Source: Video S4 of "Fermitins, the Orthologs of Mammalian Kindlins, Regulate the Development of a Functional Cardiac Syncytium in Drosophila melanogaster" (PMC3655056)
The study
The authors use RNAi and a mutant to reduce Fermitin 1 and Fermitin 2 (Fit1, Fit2), the two fly orthologs of the integrin-binding protein Kindlin-2, and examine the structure and beating of the adult heart.

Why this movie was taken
It is one of four example movies of beating hearts (two controls, Fit1 RNAi, Fit2 RNAi) behind measurements of heart rate, diameter and contraction. Genotype here: Hand-Gal4; UAS-Fit2 VDRC, so Fit2 RNAi is driven in cardiomyocytes (the driver is also active in pericardial nephrocytes and gut enterocytes). The fly is an adult female, 5-7 days old; the ventral abdomen was opened in artificial haemolymph to expose the heart, which lines the dorsal cuticle. The assay films body segments A2 and A3. Single greyscale video-microscopy view, no fluorescent marker. 300 frames cover a representative 10 s (about 0.03 s per frame). No scale bar; orientation not stated.

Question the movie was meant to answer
How does the heart wall move during beating when Fit2 is targeted by RNAi: how often, how far, and how alike in different regions?

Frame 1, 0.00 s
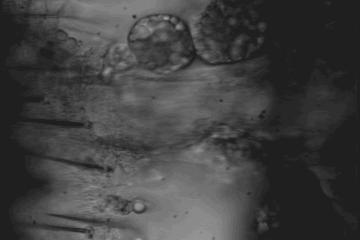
The adult fly heart is a muscular tube one cell layer thick, suspended along the dorsal midline, and it pumps haemolymph through an open circulation. Its cardiomyocytes carry mainly circumferential myofibrils. In other work the beat is myogenic (PMC11699522, larva); cell-to-cell coupling, probably through gap junctions, would let these cells shorten together and squeeze the lumen (systole), after which the stretched matrix and alary muscles help reopen it (diastole). A ventral layer of longitudinal muscle lies against the tube (PMC3143160). Kindlins work with talin to activate integrins (PMC4749545), which tie myofibrils to the extracellular matrix and neighbouring cells. Depleting Fit2 therefore tests whether cardiomyocytes can still build and anchor a contractile apparatus that moves the whole wall.

Here the heart crosses the field as a broad, pale band between two darker wall lines. One runs beside large, round, vesicle-filled cells, probably pericardial nephrocytes, though fat body cells are possible; the opposite wall curves inward at one end, beside a clump of granular tissue, and beyond the clump dim, poorly lit tissue may continue the heart. The faint lengthwise striations within the band probably belong to the longitudinal muscle layer. The lumen looks wide and open, consistent with a relaxed or weakly contracting heart, but a single frame cannot assign a phase of the beat, and without a scale or control it cannot show dilation.

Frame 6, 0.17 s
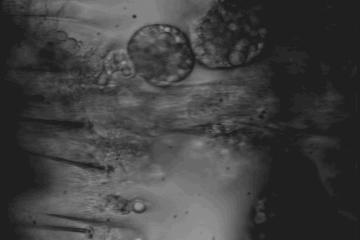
The heart goes into systole: its cardiomyocytes shorten circumferentially and draw both walls toward the midline, so the wide tube of the first frame was in, or close to, diastole. Most of the inward movement in the widest part is over by about 0.07-0.10 s, and the walls there then stay nearly still to 0.17 s, which suggests that tension is being held and relaxation has not begun.

The widest part narrows by a third or slightly more. Beside the granular clump the same curved wall moves inward only about half as far. Before and during this, the clump is pulled lengthwise toward the widest part by more than it moves inward, as expected if that part shortens first and drags on tissue that is still slack. The dim tissue beyond the clump is still wide at 0.07 s and then narrows from both sides, so it is probably a further stretch of heart contracting slightly later. The first large round cell is carried inward with the heart, probably through matrix tethers; its neighbour follows late and less than half as far, so a gap opens between it and the wall.

Despite Fit2 RNAi, these myofibrils can therefore still pull the wall quickly. The uneven displacement could reflect the sequence of contraction, regional weakness or local attachments, and one contraction gives no rate.

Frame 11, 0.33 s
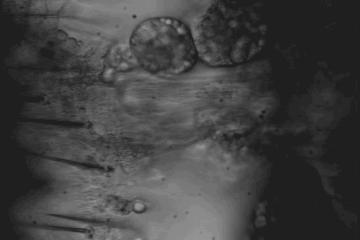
The heart relaxes into diastole: cardiomyocyte tension falls, presumably as calcium is pumped back into the sarcoplasmic reticulum and crossbridges detach, and the widest part of the tube springs open first. Outward movement there is slight at 0.20 s, clearest by 0.23-0.27 s, then slows, so both the held contraction and the reopening are brief. Recoil of stretched matrix and pull from alary muscles probably supply the force, although neither is resolved here.

Both walls move apart, and the curved wall again bulges outward where it had been drawn in most. The first large round cell rides back with its wall, and the gap beneath its neighbour largely closes, which supports a mechanical link between that cell and the heart. The wall beside the granular clump does most of its return after 0.27 s, and the dim tissue beyond is still narrowed at 0.23-0.27 s. The clump now slides lengthwise past its resting place toward that dim tissue, the reverse of its movement at the start of the beat. Since the dim tissue also narrowed late, a contraction that reaches that end later fits better than slow relaxation alone, although tethering may add to the lag. Despite Fit2 RNAi, this heart completes a contraction and reopens, but one beat cannot give a rate.

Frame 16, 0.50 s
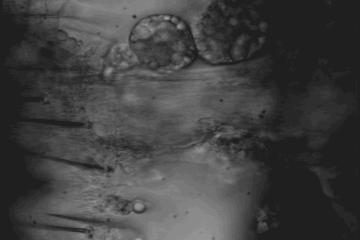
The heart completes its relaxation and enters a resting diastole. Most of the remaining outward movement is over by about 0.40 s, and the walls then stay almost still to 0.50 s. The cardiomyocytes have probably shed most of their active tension, leaving the tube held open by its stretched matrix and alary muscles until the next pacemaker discharge.

The late movement is strongest where the wall meets the granular clump, which shifts outward with its fine fibres after the rest of the curved wall has largely reopened. This supports the regional lag noted earlier, although slow calcium removal, stiffness and tethering remain possible contributors. The first large round cell moves outward with its wall over the last third of its path, and its neighbour follows by a smaller amount. Sharper lengthwise fibres inside the band may simply have moved into focus.

No second contraction starts here, so this cycle lasts more than about 0.4 s; Fit2 RNAi has not prevented a quiet interval after this beat.

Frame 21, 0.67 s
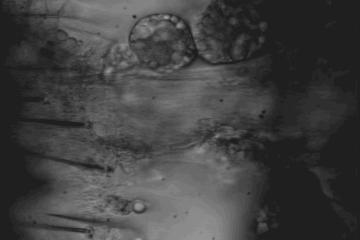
The heart stays in diastole. Both walls and the granular clump hold their positions to within a very small drift, and the large round cells creep outward with the adjoining wall by an amount barely above frame-to-frame jitter. The tube is therefore close to its resting width, probably set by the balance between wall and matrix stiffness and the outward pull of the alary muscles, while the cardiomyocytes await the next pacemaker depolarisation.

No stretch of wall twitches on its own during this pause, including beside the late-relaxing clump, so that earlier lag has not left a visible local contraction. The quiet phase now exceeds about 0.25 s, and the interval since the first contraction began exceeds about 0.6 s. If this cycle is typical, the rate is below roughly 1.6 beats per second, but without a second beat or a control it cannot be attributed to Fit2 loss.

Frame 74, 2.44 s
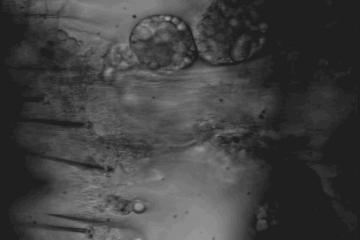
The heart beats three times with essentially the same form, so its pacemaking and contractile cycle is still working after Fit2 RNAi. Systoles begin near 0.73, 1.40 and 2.07 s, giving cycles of about 0.67-0.70 s and a rate near 1.5 beats per second. In the last of them, the walls rest from 1.77 to 2.01 s, and the cardiomyocytes then contract rapidly, drawing the curved wall inward by 2.11 s and narrowing the widest part by at least a third. Shortening persists to about 2.21 s before the tube reopens, more slowly than it closed.

The regional pattern recurs too. Each time the granular clump is first dragged lengthwise toward the widest part, then drawn inward, and it returns late: at 2.37 s it still lies about halfway in while the first large round cell is nearly back. The lag is therefore a stable property of this region and not a one-off. The dim tissue beyond the clump also narrows and reopens late in each beat, which favours a contraction that reaches that end last, although stiffness or tethering could contribute. The first large round cell again rides with the heart more than its neighbour.

By 2.44 s the whole tube, including the wall beside the clump, is back to within a small margin of its earlier resting width, so three beats leave no lasting narrowing or dilation.

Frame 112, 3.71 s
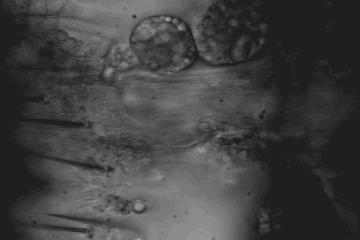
The heart repeats the same contraction twice and returns to the same resting state, so pacemaking and coupling still drive a stereotyped beat under Fit2 RNAi. Systoles begin near 2.68 and 3.34 s; the cycle before the first is about 0.60 s, the shortest so far, so the interval varies a little from beat to beat. In the second beat, the walls are quiet from 3.04 to 3.28 s, the cardiomyocytes draw them inward by 3.38 s, narrowing the widest part again by about a third or slightly more, and tension is largely held to 3.48 s. The tube reopens through 3.55-3.61 s and is almost at rest by 3.71 s.

The first large round cell again follows its wall, and the gap beneath its neighbour opens and closes. The granular clump is pulled lengthwise at 3.28-3.34 s, before it moves inward, and it and its fine fibres regain their resting arrangement only after 3.61 s, so both the early drag and the late return recur.

These two systoles follow the previous one at about 0.60 and 0.67 s, which supports a fairly regular rate near 1.5 beats per second.

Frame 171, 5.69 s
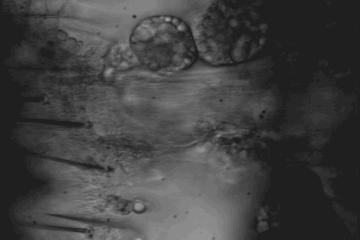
The heart completes three more beats and returns to essentially the same resting width as at 3.71 s, so this Fit2-RNAi tube shows no progressive dilation, stiffening or loss of grip over these seconds. Systoles begin near 4.05, 4.68 and 5.32 s. In the last, after a still diastole from about 5.1 s to 5.28 s, the cardiomyocytes pull both walls in by 5.35 s and hold to about 5.45 s. The tube has largely reopened by 5.62 s and is almost settled by 5.69 s.

The first large round cell again travels with its wall and is about a third of the way back by 5.52 s, when the granular clump is still more than half displaced. Dim tissue beyond the clump begins to narrow only at about 5.35 s, when the widest part is already closed, and is narrowest near 5.5 s, as the widest part reopens. Its borders close from both sides, which passive pulling from one end would not readily produce, so a contraction reaching that end later is the likelier reading.

The cycles last about 0.64-0.70 s, which supports fairly steady pacemaking near 1.5 beats per second.

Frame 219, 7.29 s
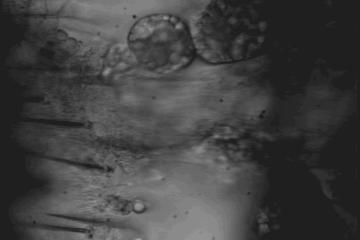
The heart completes two more beats and begins another from an unchanged resting state. Systoles begin near 5.95 and 6.62 s. In the second, the cardiomyocytes are already pulling the walls inward at 6.62 s and reach strong systole by 6.69 s. Most of the tube has reopened by 6.96 s and rests from about 7.02 to 7.22 s. At 7.29 s the granular clump and the first large round cell are already shifted slightly along the heart toward the widest part, and the heart wall blurs while the cuticle bristles stay crisp, although neither wall has yet moved inward appreciably. This lengthwise drag has opened every earlier beat, so a new contraction is starting. It comes about 0.70 s after the same stage of the previous beat, within the range of the earlier cycles.

The regional sequence recurs. By 6.86 s the first large round cell is about 40 per cent of the way back, while the granular clump is still mostly drawn in and the dim tissue beyond it is narrowed. This favours a later contraction toward that end, although passive pulling may contribute. Fit2 RNAi has not visibly abolished regular pacing or strong shortening here, but whether either is reduced requires the controls.

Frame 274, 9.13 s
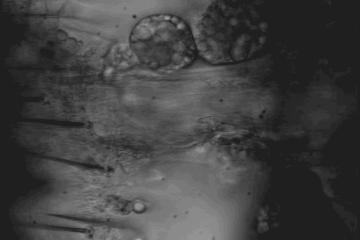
The heart completes three more beats of the same form, with systoles beginning near 7.32, 8.03 and 8.70 s, and returns to the same resting width, so across about 9 s this Fit2-RNAi tube shows no fatigue, progressive dilation or loss of attachment. In the last beat, the cardiomyocytes stay relaxed from 8.46 to 8.63 s, are shortening strongly by 8.70 s, and narrow the widest part by at least a third at 8.80 s. Reopening is slower, running through 8.90-9.03 s and settling by 9.13 s.

At 8.70 s the first large round cell has already travelled most of its way inward. The granular clump has been dragged lengthwise but has barely moved inward, and the dim tissue beyond it is still wide. At 8.90 s that cell is about a third of the way back, but the dim tissue remains near its narrowest and the clump is still mostly drawn in. Late onset as well as late return favours delayed contraction over slow relaxation alone.

Cycles here last about 0.67-0.70 s. From the first systole to this one the heart completes 13 cycles in 8.7 s, so pacing is fairly steady near 1.5 beats per second; any Fit2 effect on rate or excursion needs the controls.

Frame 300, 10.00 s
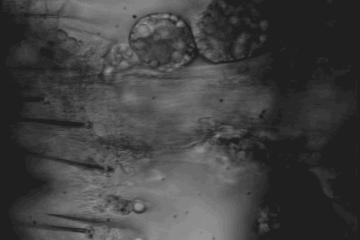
The heart completes one more full beat and ends the recording in diastole. The cardiomyocytes stay relaxed to about 9.30 s. By 9.43 s they hold strong systole, with the curved wall drawn in, the widest part narrowed by a third or slightly more, and the first large round cell carried inward while a gap opens beneath its neighbour. Reopening has begun by 9.57 s, is about three-quarters complete at that cell by 9.70 s and is settled by 9.87 s.

At 9.57 s that cell has come back about a quarter of its path, yet the fibres at the granular clump are still almost fully drawn in and the dim tissue beyond is near its narrowest, although it had only started to move at 9.43 s. At 9.70 s the clump is still about half displaced. The regional delay therefore persists. Later activation toward that end is the likelier reading, with passive pulling as a possible contributor.

This systole begins roughly 0.7 s after the last, so pacing stays near 1.5 beats per second. Fit2 RNAi has left a regular, vigorous beat here; milder changes in rate, diameter or excursion could be judged only against the controls, and knockdown efficiency is not shown.

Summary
The heart tube works as a cyclic pump. Pacemaking triggers coupled cardiomyocytes to shorten their circumferential myofibrils, and stretched matrix and alary muscles then probably reopen the lumen. Fifteen systoles occur, beginning near 0.03, 0.73, 1.40, 2.07 and 2.68 s and continuing to 9.40 s, with none skipped. Cycles average about 0.67 s.

In each beat the clump is first dragged lengthwise toward the widest part. The walls of the widest part close within about 0.1 s, hold briefly, reopen more slowly and pause. The widest part narrows by a third to two-fifths. The first round cell rides with its wall, while the wall at the clump and the dim tissue beyond close and reopen later. Resting and systolic wall positions repeat to within about 1-2 per cent of heart width from first beat to last, so this Fit2-RNAi heart does not progressively dilate or lose its grip. The 0.00 s frame matches 7.29 s and catches a contraction just beginning.

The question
How often: about 1.5 beats per second, with cycles of 0.60-0.70 s. How far: the widest part narrows by roughly 35-40 per cent in every beat, with no scale bar. How alike: regions beat at the same rate but not at the same moment or by the same amount. The curved wall moves about twice as far as the wall beside the clump, and the dim end closes about 0.03-0.07 s later and reopens about 0.1 s later.

The study's two control movies beat faster (about 2.9 and 1.9 per second), and wall motion in each of their beats is over in about 0.26 s, against 0.43 s here. At one clear site, the first control narrows by about a third, so strong shortening here is not obviously reduced. With one animal per genotype and different fields of view, the slower rate and longer motion cannot be assigned to Fit2 loss, and knockdown is not shown.

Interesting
1. The dim tissue beyond the clump narrows from both sides, late in every beat, so it is probably a further stretch of heart that contracts after the part in view. I am confident of the delay, less so of the tissue's identity. A smaller delay along the tube also appears in one control, so it need not come from Fit2 loss. Calcium imaging at several sites would separate slow conduction from slow mechanics. Since the head end is not marked, the direction cannot be called forward or backward.

2. The clump slides along the heart toward the first-contracting part as each beat starts, then overshoots the other way while the dim end is still contracted. Cuticle bristles stay put, so this is not stage movement. The two ends may pull in turn on the slack tissue between them, although shortening of the longitudinal muscle could also contribute. Labelling that muscle and imaging quickly in three dimensions would test this.

3. The first round cell follows the wall more than twice as far as its neighbour, opening a gap in systole. Matrix tethers may differ between the cells, or the neighbour may simply sit where the wall moves less. In other work on larvae, loss of the cardiac matrix protein Pericardin detaches nephrocytes from the heart (PMC5936059). Labelling Pericardin and nephrocyte markers, then laser-cutting the link, would test the tether, with controls needed to implicate Fit2.

